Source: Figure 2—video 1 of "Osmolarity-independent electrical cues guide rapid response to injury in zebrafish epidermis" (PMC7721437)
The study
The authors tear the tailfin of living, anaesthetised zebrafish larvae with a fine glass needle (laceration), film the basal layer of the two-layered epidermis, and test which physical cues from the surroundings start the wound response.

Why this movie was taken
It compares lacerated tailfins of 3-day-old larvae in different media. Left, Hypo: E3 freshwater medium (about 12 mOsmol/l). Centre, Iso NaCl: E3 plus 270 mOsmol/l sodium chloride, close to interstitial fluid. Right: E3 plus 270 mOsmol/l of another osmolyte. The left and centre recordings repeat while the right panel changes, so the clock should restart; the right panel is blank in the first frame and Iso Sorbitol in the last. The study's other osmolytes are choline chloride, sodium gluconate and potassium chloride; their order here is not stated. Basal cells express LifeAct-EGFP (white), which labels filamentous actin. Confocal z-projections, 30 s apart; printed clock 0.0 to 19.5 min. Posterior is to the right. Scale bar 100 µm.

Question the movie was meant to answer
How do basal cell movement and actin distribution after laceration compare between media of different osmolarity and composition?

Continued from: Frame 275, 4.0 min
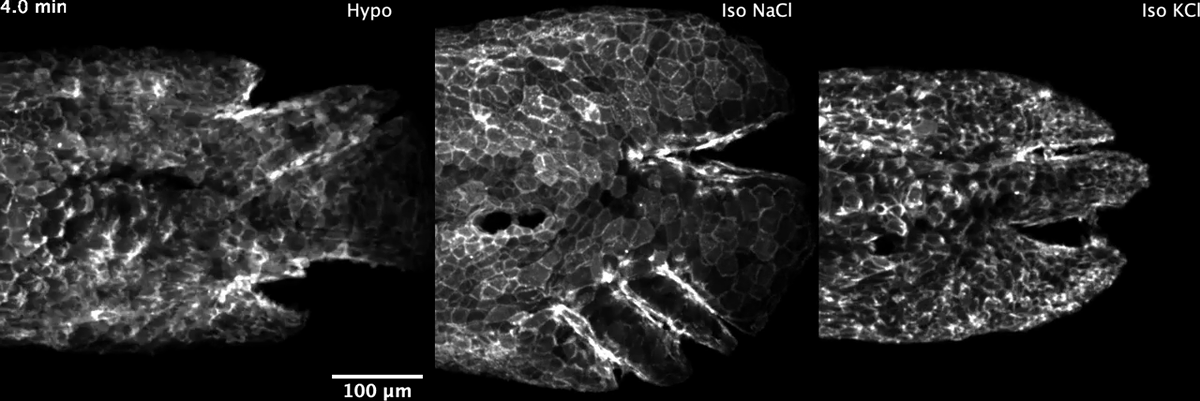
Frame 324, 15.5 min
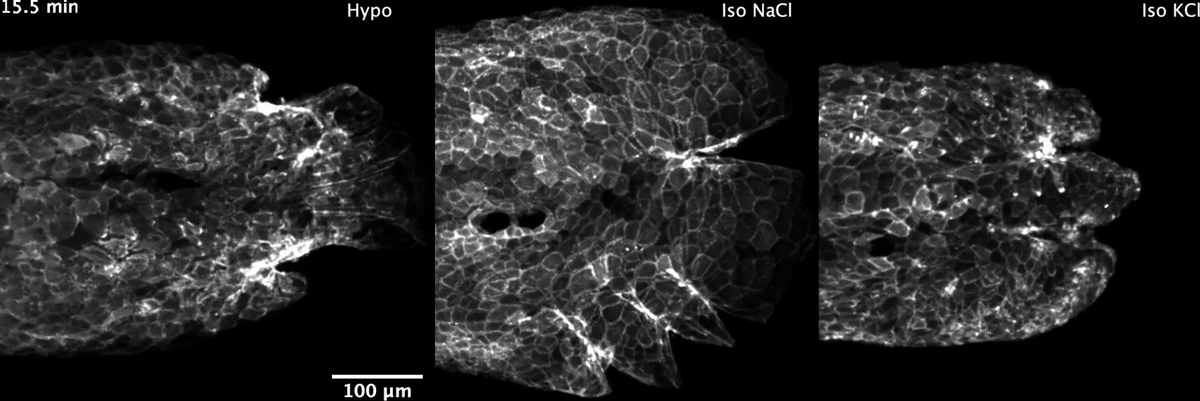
Basal cells in potassium chloride run the same transient pulse: they mobilise, gather at the clefts, then settle. F-actin patches and one-sided arcs fill the side lobes through about 7.5 min, thin out from 9.5 to 11.5 min, and yield to closed polygonal outlines by 15.5 min, first clearly near the midline. Sustained potassium depolarisation, if present, therefore does not keep cells mobilised. Scattered compact bright cells and puncta persist along one side and in the middle lobe; these may be rounded or stressed cells.

The sheet behind the clefts adds little further movement after about 7 min, when cells nearest the bases have shifted only about 14 µm tailward. The fin narrows by about 5% and then regains its width. Both clefts shorten from their bases, fastest by about 7.5 min, leaving notches. The lobe ends become blunt and shift several micrometres headward as dense F-actin foci gather at the narrower cleft's base, probably through contraction combined with crawling.

Fresh water also passes from arcs to outlines, while its distal streaks sharpen. In NaCl, seams tighten but the distant mosaic persists. Choline and potassium thus share a pulse despite opposite predicted diffusion potentials, leaving low sodium or separate converging routes possible; gluconate still excludes sodium loss as the sole trigger.

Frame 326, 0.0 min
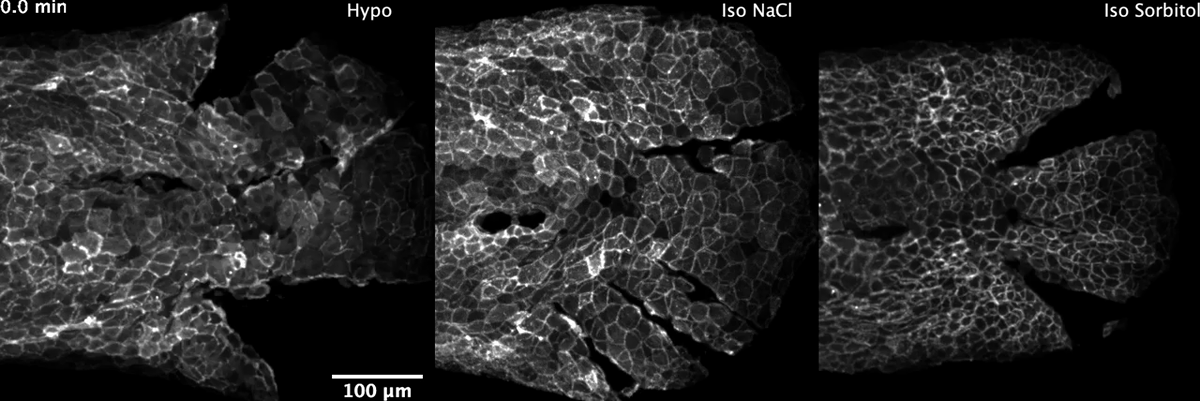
Sorbitol now separates the two cues that fresh water combines. This uncharged osmolyte nearly matches interstitial osmolarity, so little water should enter the torn fin, yet sodium and chloride outside stay as scarce as in fresh water and can still leak out through a poorly conducting medium. If these basal cells mobilise, salt loss or the resulting electrical change is enough without osmotic swelling. If they stay quiet, fresh water probably acts through swelling, and the substitute salts through effects of their own. Mobilisation alone would not distinguish sodium loss, chloride loss and altered fields.

At this starting point, two open gashes separate a fan-shaped middle lobe from the side lobes. Basal cells form an almost unbroken polygonal mosaic right up to the tears, with no dense F-actin band along the wounds. Borders in part of one side lobe are already brighter, so they cannot count as a later response.

Fresh water and NaCl have simply restarted.

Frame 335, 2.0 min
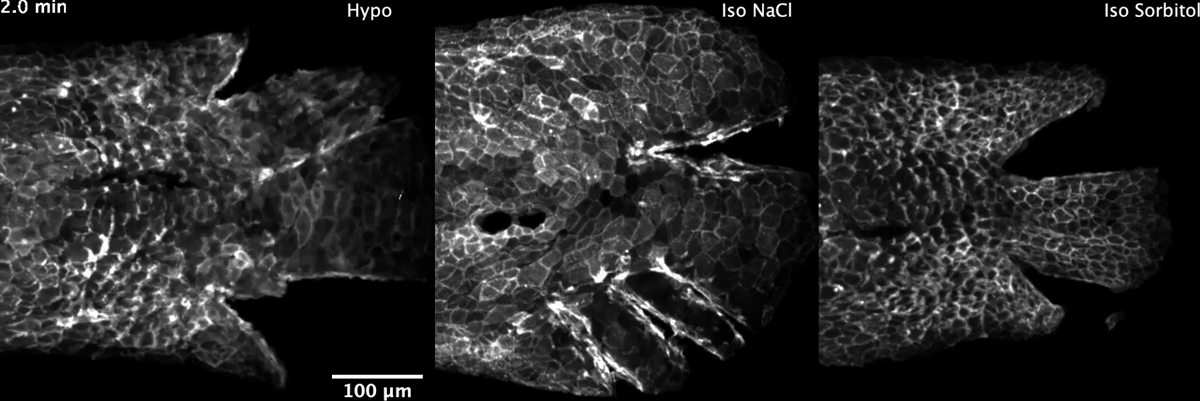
Basal cells in sorbitol mobilise about as early in the recording as those in fresh water, so neither osmotic swelling nor a salty, conductive medium is needed to start the response. Within about 1 min, F-actin in cells headward of the gashes gathers into short one-sided arcs, as expected if cells polarise and extend lamellipodia. By 2 min the arcs reach roughly 150–200 µm headward, including midline tissue that was slower to respond in gluconate. The sheet moves as the arcs form: cells 50–100 µm headward have already slid about 7 µm tailward past a stationary midline gap, and the fin has narrowed by more than a tenth near the gashes. The fan-shaped middle lobe also narrows while keeping its mosaic, probably through crawling and contraction together.

Fresh water shows similar streaks by 1–1.5 min. In NaCl, F-actin lines the tears by 0.5 min and thickens, while borders in the narrow strips between clefts fade, probably as nearby cells redistribute actin or are pulled toward the edges; the distant mosaic persists.

Loss of external NaCl, whether it leaves the medium salty or not, is what the mobilising media share. A disturbed ion balance at the tear, or its electrical consequence, is now the simplest common trigger, though sorbitol cannot tell the two apart.

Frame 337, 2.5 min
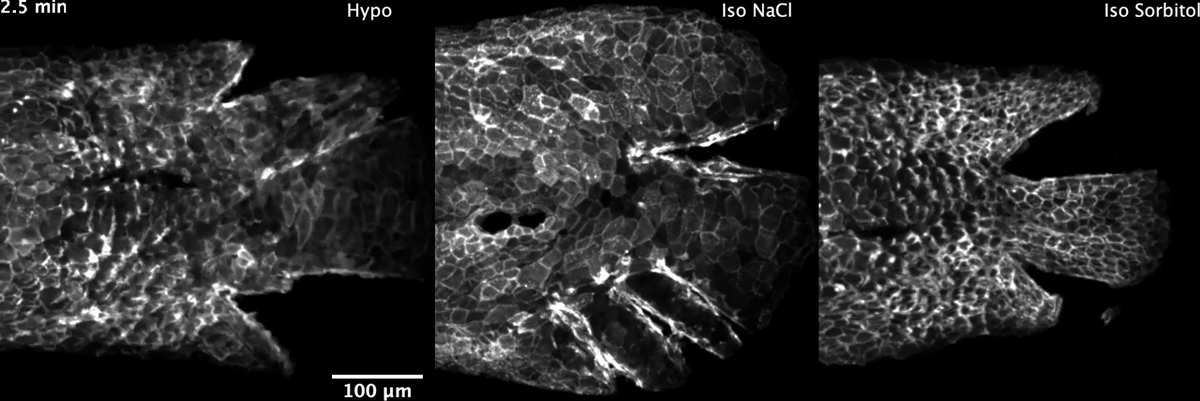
Basal cells in sorbitol are strengthening a coordinated polarity toward the wounds. Headward of the gashes, one-sided F-actin arcs brighten and line up in rows across the midline, while the borders between them dim. Many arcs bow tailward from the dark cell body, so they are probably wound-facing lamellipodia, although cell overlap leaves it uncertain which neighbour owns each arc. The sheet keeps sliding tailward at about 2–3 µm/min as the rows sharpen, so polarised actin and movement go together here. The side lobes have only begun to swing in, while their F-actin thickens into patches.

The distal middle lobe still keeps closed polygons, while cells along its narrow neck look streaked, probably stretched by pulling from the tissue around the gash bases. Mobilisation thus depends on position relative to the tears, not simply on exposure to sorbitol.

Fresh water shows similar cross-rows of arcs as its flaps swing inward. In NaCl, wound F-actin stays dense and the distant mosaic is nearly unchanged.

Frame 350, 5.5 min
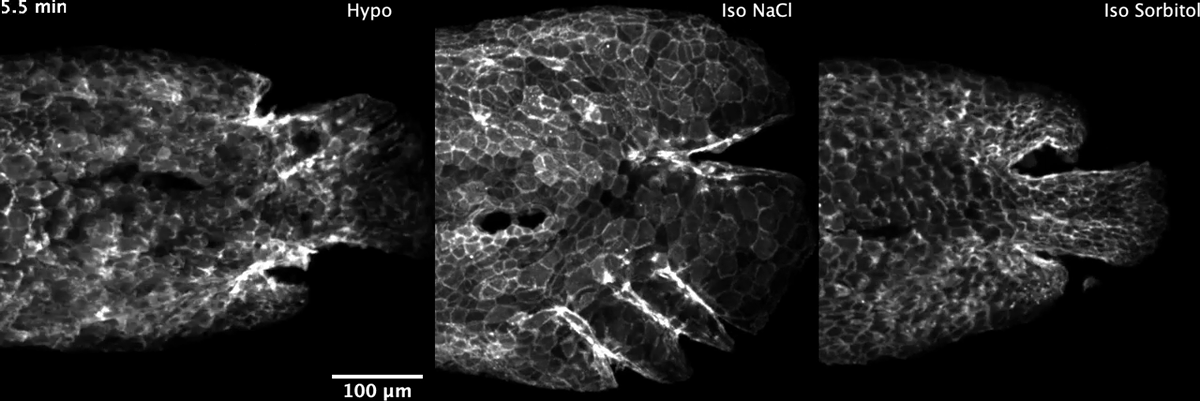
Basal cells in sorbitol keep the sheet moving tailward while the torn lobes now fold. Cells within 100 µm of the gashes move steadily, at about 2–4 µm/min, from 3 to 5.5 min, reaching about 16 µm in total. Over 3–4 min the side lobes swing inward slowly; by 5.5 min one has curled toward the middle lobe, almost enclosing its gash, while the other gash shrinks toward a slit. The fin is now at its narrowest near the gashes, down by about a fifth. The inward curl suggests that tissue shortens more along the torn edge than along the outer margin, probably through actomyosin contraction added to collective crawling. The midline rows of arcs dim but are still present, so lobe folding peaks later than arc formation, although sheet movement does not.

Distal middle-lobe cells were delayed rather than exempt: their polygons give way to lengthwise F-actin streaks, probably as cells stretch or move toward the gash bases.

Fresh water takes a similar course: its midline arc rows fade by about 4.5–5 min, its flaps fold in, and denser F-actin builds at the notches. Swelling is thus unnecessary for large-scale movement too, though it might strengthen the response. In NaCl, clefts narrow further while the distant mosaic persists.

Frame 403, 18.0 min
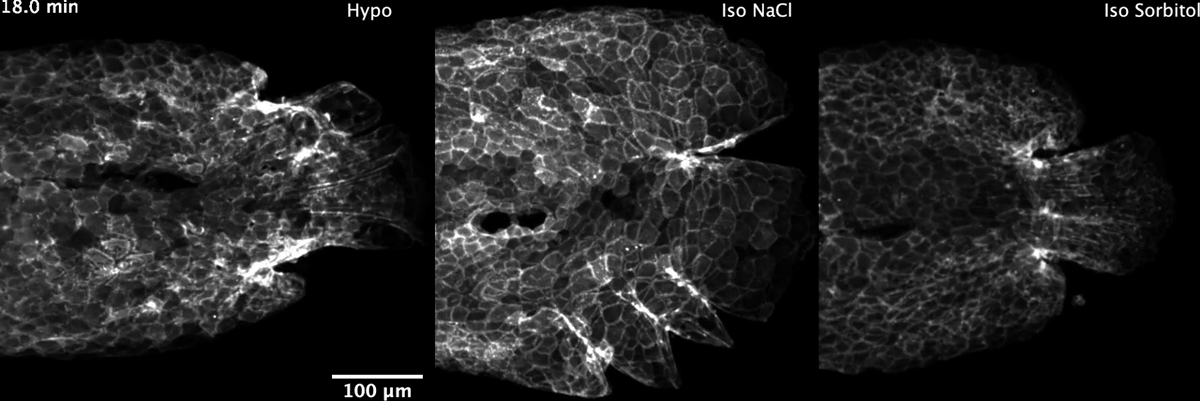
Basal cells in sorbitol now finish the same transient pulse, so neither its end nor its start requires swelling or a salty medium. The one-sided F-actin arcs are mostly gone by 7.5–9.5 min, and closed outlines take over, larger near the midline and small and crowded toward the sides, probably as protrusions retract and junctions dominate. The sheet also relaxes: tailward movement stops at about 7 min, the fin regains most of the width it lost, and cells 50–150 µm headward drift back several micrometres, as expected if a stretched sheet recoils when traction falls. Bleaching may add to the general dimming, but F-actin stays dense at three foci across the neck of the middle lobe: one at each gash base and one at the midline. Cells nearest these foci hold most of their advance. Lengthwise streaks fan tailward from the foci, and the distal lobe becomes sparse, probably because cells stretch or are drawn headward. The enclosed gash narrows to a slit without clear sealing.

In fresh water, scattered hooked arcs near the notches persist to about 11.5 min, longer than in sorbitol. Swelling might prolong protrusion, but single fish cannot show that. In NaCl, seams tighten while the distant mosaic persists.

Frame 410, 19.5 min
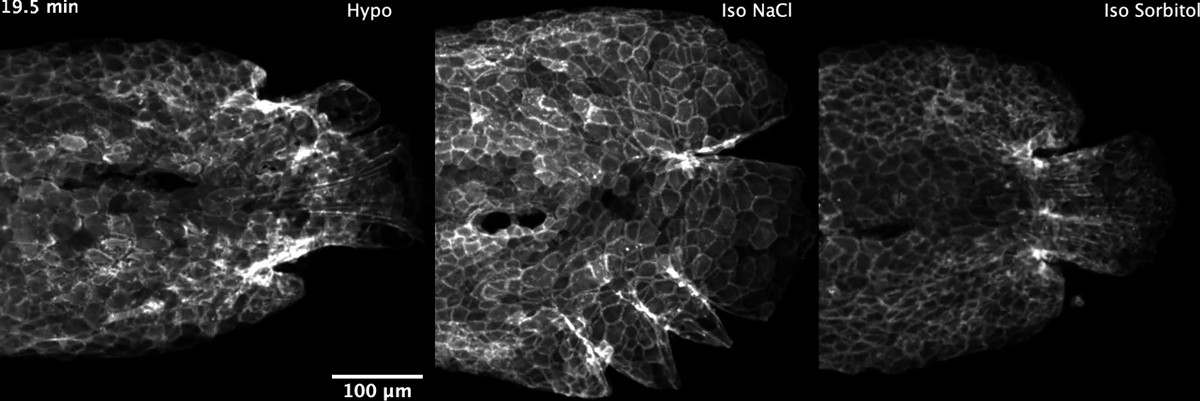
Basal cells in sorbitol now hold a nearly static sheet, with no second wave of movement. The closed outlines persist, the three F-actin foci stay across the neck of the middle lobe, and the enclosed gash remains a slit. The foci probably still carry tension, but it no longer deforms the tissue visibly.

In fresh water, cells near the notches make only small border rearrangements behind dense F-actin. The NaCl mosaic and seams barely change.

Across these fish, every near-isosmotic substitute for NaCl permits a transient, long-range pulse, so low osmolarity is not required. Fresh water still moves the sheet farthest, so swelling could add to the response. Only NaCl keeps both sodium and chloride near interstitial levels, and a disturbed ion balance at the tear, probably sensed partly through electrical fields or membrane potential, fits best. Other work credits osmotic shock with rapid wound detection, yet also finds NaCl the most inhibitory isotonic medium and suggests electric fields as one reason (PMC12916771). Here no voltage is measured, substitutes may act separately, and wounds differ between single fish.

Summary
The larval tailfin epidermis separates interstitial fluid from dilute water. When it tears, basal cells can crawl on lamellipodia and contract actomyosin; LifeAct-EGFP shows their F-actin. In fresh water, cells far from the tears rearranged F-actin within about 2 min and streamed tailward, fastest at 3–4.5 min; flaps folded in by 4–5 min, and movement largely stopped by about 9 min. In isosmotic NaCl, F-actin lined the wounds within 0.5–1 min and clefts narrowed into seams, but the distant mosaic barely moved through 19.5 min.

Choline chloride, sodium gluconate, potassium chloride and sorbitol all permitted a long-range pulse. F-actin patches or one-sided arcs spread within 1–3.5 min while the sheet moved tailward. Within 150 µm headward of the tears, the typical net shift was about 44 µm in fresh water, 30 in gluconate, 16 in choline, 12 in sorbitol, 10 in potassium chloride (followed to 15.5 min) and 3–4 in NaCl. Each mobilised fin narrowed and then widened again. Closed outlines returned at about 7.5–9.5 min in sorbitol and 15–17.5 min in the salts, while dense F-actin stayed at the cleft bases. Crawling and contraction probably acted together. The cue is probably disturbed ion balance or its electrical consequences, but neither was measured.

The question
The movie answers the comparison largely, though not its cause. Its clearest result is that isosmotic NaCl restricts the response to the wound edges, whereas fresh water and all four substitutes allow tissue-wide movement and F-actin redistribution. The 0.0 and 19.5 min frames show this for fresh water, NaCl and sorbitol, supported by choline at 15.0 min, gluconate at 17.5 min and potassium chloride at 15.5 min; the 2–7.5 min frames show mobilisation itself. Low osmolarity is therefore not required, and ionic composition matters. The larger movement in fresh water leaves room for swelling as a contributor, as other work on fish wounds proposes (PMC12916771). The movie does not identify the ion or prove an electrical cue. Each medium has one fish, wounds differ, the delay from tearing to filming is unknown, and single protrusions are not resolved, so small differences in onset or distance should not be ranked.

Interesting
1. Mobilisation ends while clefts remain open (choline, gluconate, sorbitol). The cue may fade when a barrier is restored, or cells may adapt. The observation is firm; the cause is uncertain. A dye-permeability assay with superficial cells labelled, plus re-wounding or a medium switch after settling, would distinguish these.

2. The epidermal sheet contracts and then relaxes. Near the clefts the fin loses about 20% of its width in choline, gluconate and sorbitol, 13% in fresh water and 5% in potassium chloride, then regains part or all of it as arcs vanish; in sorbitol, cells also drift back several micrometres. In sorbitol the sheet moves while its arcs are forming, and only lobe folding comes later, so arcs do not clearly precede movement. Recoil after traction falls is my preferred reading, but fluid re-entry or curling of the fin could also widen it. Mosaic labelling and a myosin reporter, with Arp2/3 or myosin inhibition and volumetric imaging, would test it.

3. Dense F-actin foci persist at cleft bases while distal lobes become sparse and streaked in fresh water, gluconate and sorbitol. Tissue converges on the foci from both sides, so they may be contractile anchors that stretch distal tissue or draw cells headward. Tension is plausible but unproven, and streaks could be folds. Laser cutting of foci, myosin imaging and tracking of distal cells would test this.

